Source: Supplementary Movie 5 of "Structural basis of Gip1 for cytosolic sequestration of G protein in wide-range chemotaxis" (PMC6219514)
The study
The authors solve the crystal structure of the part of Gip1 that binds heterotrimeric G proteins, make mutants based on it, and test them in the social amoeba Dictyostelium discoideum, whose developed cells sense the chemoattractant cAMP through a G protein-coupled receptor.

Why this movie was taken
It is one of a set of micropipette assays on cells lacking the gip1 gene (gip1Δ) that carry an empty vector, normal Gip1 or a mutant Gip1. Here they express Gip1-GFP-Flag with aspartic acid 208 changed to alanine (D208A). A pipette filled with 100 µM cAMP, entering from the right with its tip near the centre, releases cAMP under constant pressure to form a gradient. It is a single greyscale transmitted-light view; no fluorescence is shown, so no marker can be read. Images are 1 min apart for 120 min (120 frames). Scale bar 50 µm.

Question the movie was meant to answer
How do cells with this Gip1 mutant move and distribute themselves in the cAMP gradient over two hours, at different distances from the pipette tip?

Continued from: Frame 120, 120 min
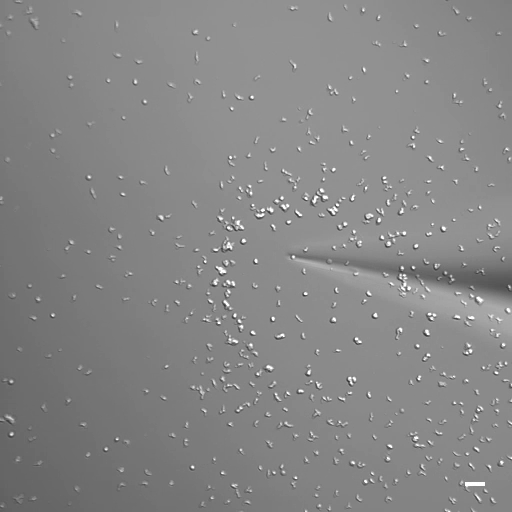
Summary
Developed Dictyostelium cells read cAMP through cAR1 and Gα2βγ, which bias where actin-rich pseudopods form and persist. Here the only Gip1, the protein that holds a cytosolic G protein reserve, carries D208A. At 0 min the cells lay scattered, mostly compact and without a shared orientation. From about 10–25 min outer cells became elongated or branched, more entered the field, and a weak inward drift was already present in the outer population. By 38 min some outer cells moved persistently inward, and by 53 min they formed a broad arc about 300 µm from the tip. Opposite the shaft, this front reached just over 200 µm by 69 min. It then crept at about 2 µm/min or less, to 190–205 µm by 84 min and about 180 µm by 95 min, and slower still to 150–160 µm by 118–120 min, while cells behind kept arriving. Inner cells went on reshaping and exchanging neighbours, although they covered less ground. Higher cAMP probably left them unable to keep one pseudopod dominant. No cluster formed at the tip.

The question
The movie answers the descriptive question clearly and the mechanistic one only partly. D208A cells far from the source migrate toward it, though loosely and with much branching (38–69 min). Nearer in they slow progressively and pile up as an arc around a sparsely occupied zone (84–120 min; compare 0, 69, 97 and 120 min). The arc is uneven: at 120 min its dense edge lies roughly 110–130 µm from the tip above it and farther away, and more diffuse, below. In the companion movies, cells with normal Gip1 pack around the tip by 80–100 min, and over two hours the area they cover within 75 µm of it rises several-fold. Null cells, like D208A cells, end as a loose arc with little change there. D208A therefore looks much closer to loss of Gip1 than to normal Gip1. This fits other work in which Gip1-dependent G protein redistribution is required for gradient sensing at higher cAMP (PMC8369479). Each strain is seen in one movie, starting densities differ, and cAMP was not measured, so the size of the defect is uncertain.

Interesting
1. Cell shape changes with position. By 120 min many inner-edge cells are compact and bunched and isolated cells in the gap are rounder, while many outlying cells are thin and elongated. Strong cAMP may cause uniform contraction or lower adhesion to the substrate, though crowding could contribute. I am fairly sure of the pattern, not of the cause. Imaging Ras, F-actin and myosin II reporters in uniform cAMP doses would test it.

2. The limit creeps inward throughout 69–120 min, slowing as it goes, and the null front is also still moving in at 120 min. Cells may slowly adapt, phosphodiesterase may degrade cAMP, or pipette output may fall. The creep is fairly certain, its cause unknown. A fluorescent tracer would report delivery, and a non-hydrolysable agonist such as Sp-cAMPS would test degradation.

3. Streams never last: rows and clumps form and loosen within minutes (22–25, 97–103 min), even where cells are dense. Normal-Gip1 cells do form elongated head-to-tail chains near the tip late in their movie, so pipette cAMP alone does not prevent chains. Weaker relay, steering or adhesion in D208A cells could explain the difference, as could their lower density near the tip. A cAMP biosensor and pipette-free aggregation would separate these.

